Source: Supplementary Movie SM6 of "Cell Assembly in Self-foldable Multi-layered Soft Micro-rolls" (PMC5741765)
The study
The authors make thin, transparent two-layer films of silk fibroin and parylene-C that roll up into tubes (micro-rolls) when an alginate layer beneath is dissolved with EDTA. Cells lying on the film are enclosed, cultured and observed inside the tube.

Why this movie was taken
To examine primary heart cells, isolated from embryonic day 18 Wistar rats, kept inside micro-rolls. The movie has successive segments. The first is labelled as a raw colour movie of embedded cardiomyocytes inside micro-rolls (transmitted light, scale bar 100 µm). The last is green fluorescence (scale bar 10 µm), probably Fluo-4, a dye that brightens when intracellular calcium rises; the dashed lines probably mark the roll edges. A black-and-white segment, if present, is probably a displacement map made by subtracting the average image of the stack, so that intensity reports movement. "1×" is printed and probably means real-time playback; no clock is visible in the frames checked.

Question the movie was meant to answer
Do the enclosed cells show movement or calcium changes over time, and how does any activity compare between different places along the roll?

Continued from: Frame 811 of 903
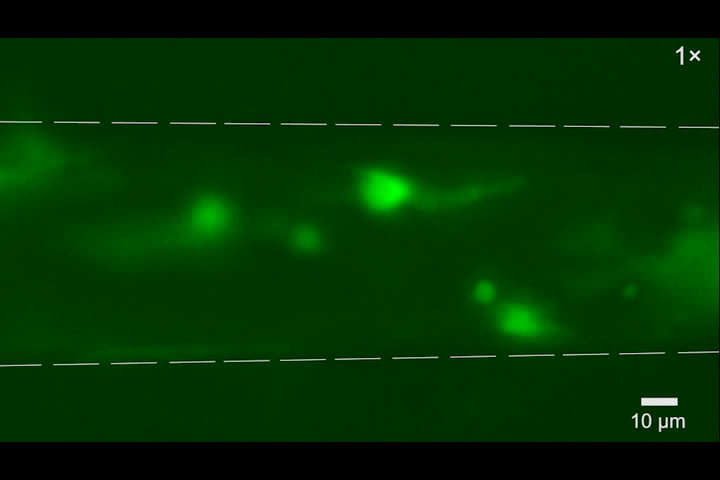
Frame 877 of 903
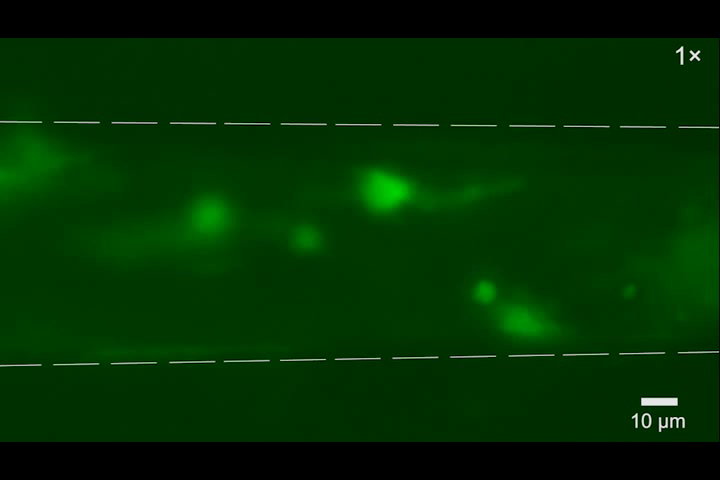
The heart cells complete a sixth calcium cycle and start a seventh on schedule. Fluo-4 in the triangular and elongated cells falls steadily, surges in both, falls again and is now rising. These two cycles span about 67 frames, so the rhythm of roughly 34 frames holds at a little over a second each, with no sign of fading peaks or calcium overload.

The activation order repeats too. The end cell brightened first, about three frames ahead. The triangular cell is now a little over half way up, the elongated cell about a third, and the small central cell and blurred tissue at the far end are still low. A fixed conduction path from one pacemaker, probably through unseen cells, fits better than independent pacemakers.

The elongated cell's signal is already compact while its rounded neighbour remains sharp and in place, hinting that calcium rises in the cell body before much shortening. In the sixth cycle that neighbour shifted by about half a micrometre only some eight frames after the upstroke, as contraction following calcium would produce.

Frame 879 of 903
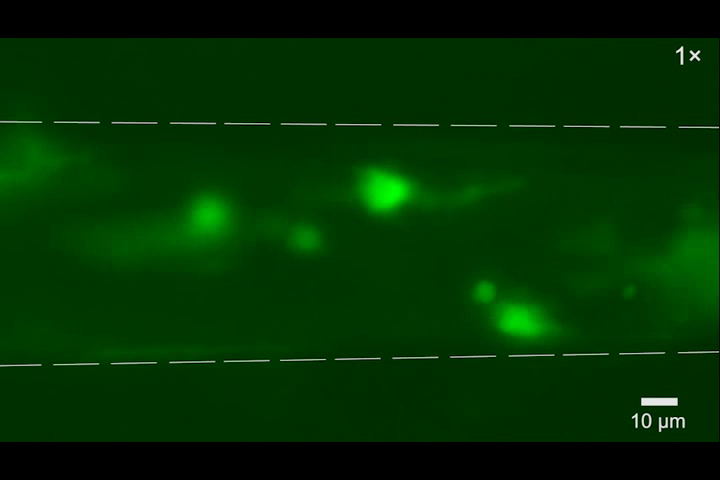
The heart cells complete the upstroke of their seventh calcium release. Fluo-4 climbs to its peak in the already bright triangular cell and surges in the elongated cell, so the elongated cell again follows, by less than a frame. The blurred tissue at the far end and the faint lengthwise band beside the other rounded cell also rise, while the small central cell has begun to brighten but is far from its peak. This repeats the activation order, which still fits a fixed path through partly out-of-focus cells, though it does not locate the pacemaker.

Contraction is probably just starting. The elongated cell's bright centre moves only about 1 µm toward its rounded neighbour, which dims and softens slightly without moving noticeably. Calcium is therefore high before signs of movement are fully developed, the order expected if troponin-driven shortening follows release. The end cell is dimming because its calcium rose earlier, although movement through focus could add to this.

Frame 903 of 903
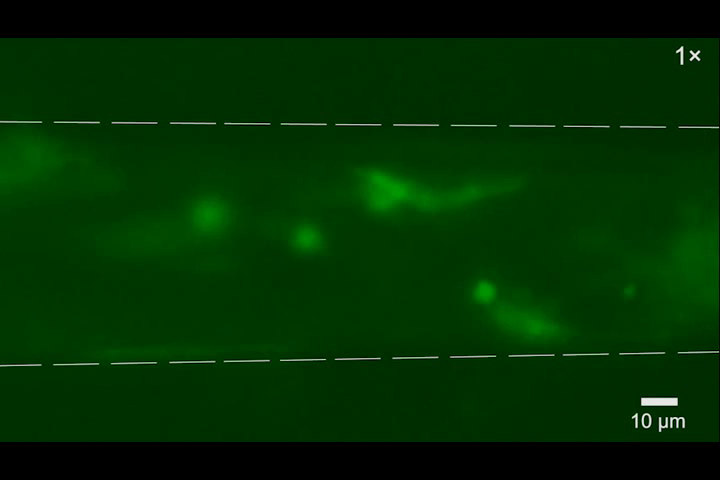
The heart cells clear their seventh calcium load, and the movie ends before an eighth release would be due. Fluo-4 in the triangular cell's body stays high for about six frames, drops most of the way over the next eight, then declines slowly. The elongated cell starts falling sooner, so clearance, local movement or both differ between cells. The small central cell again keeps its signal while the others dim.

The elongated cell's signal lengthens within four to six frames, while calcium is still fairly high. Its rounded neighbour shifts by about half a micrometre over the same few frames and is back within about sixteen. That supports contraction developing just after the calcium rise, with spread of calcium from the cell body probably adding to the change in shape.

Overall, the enclosed cells show repeated contraction and, probably in another field, repeated calcium release. Several sites share a rhythm with reproducible offsets, which fits coupled excitation. Movement recurs about every 29 frames, with local contraction mostly on alternate beats, and calcium about every 34, so the two records cannot be matched beat for beat, and the coupling route remains unproven.

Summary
Heart cells enclosed in a silk–parylene tube form granular aggregates joined by lengthwise strands, and they beat. In the raw segment some movement recurs about every 29 frames (one second at ordinary video rates). On alternate beats, around frames 9, 67, 125, 183 and 240, the near and far aggregates contract, drawing in neighbouring tissue by 1–2 µm. On the beats between, the whole roll shifts sideways by nearly 1 µm without local shortening. One contraction, at frame 271, followed the previous one without a skip. The processed map shows the same sequence, with large surges at 369, 427, 483, 543 and 573 and weaker pulses between, so it is probably the same clip.

In the Fluo-4 segment, probably another field, calcium surged about every 34 frames (just over a second) seven times from frame 675 to 903. Each rise took a few frames and the decline about twenty. In cardiac myocytes generally, an action potential opens L-type channels, triggers sarcoplasmic reticulum release and drives shortening, and pumping and Na⁺/Ca²⁺ exchange then restore rest. The traces fit that cycle, and peaks did not clearly fade.

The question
Yes, the enclosed cells show both movement and calcium change. Aggregates about 500 µm apart begin contracting within about a frame of each other. Fluo-4 rises almost together in the triangular and elongated cells, about 50 µm apart (675, 709, 743, 777, 811, 845, 879). A blurred cell at one end leads by about three frames, the small central cell peaks last, and one rounded cell does not cycle. Shared rhythm fits coupled excitation, but a common driver or mechanical pulling could also match movements. Movement and calcium were not recorded together and their intervals differ, so neither coupling nor beat-by-beat correspondence is established.

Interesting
The aggregates contract on alternate beats while the roll and the rounded cells outside move on every one. A driver elsewhere, answered two-to-one by the myocytes in view, would explain this, as might contractions that alternate in strength. I am confident of the pattern, not the cause. Voltage and calcium imaging of roll and dish together, with pacing at different rates, would separate these.

The end cell's calcium rises about a tenth of a second before the triangular cell's, roughly 100 µm away, in every release from 675 on. In neonatal rat monolayers conducting at 10–14 cm per second [PMC6438583], that distance would take about a millisecond. Excitation may detour through unseen cells or pass weak junctions. Fast volumetric imaging and connexin-43 staining could trace the route.

The elongated cell's rounded neighbour shifts by about half a micrometre, most strongly some eight frames after each calcium upstroke. It probably marks contraction following calcium. Imaging with a myosin inhibitor such as blebbistatin should abolish the shift but leave the calcium rise.

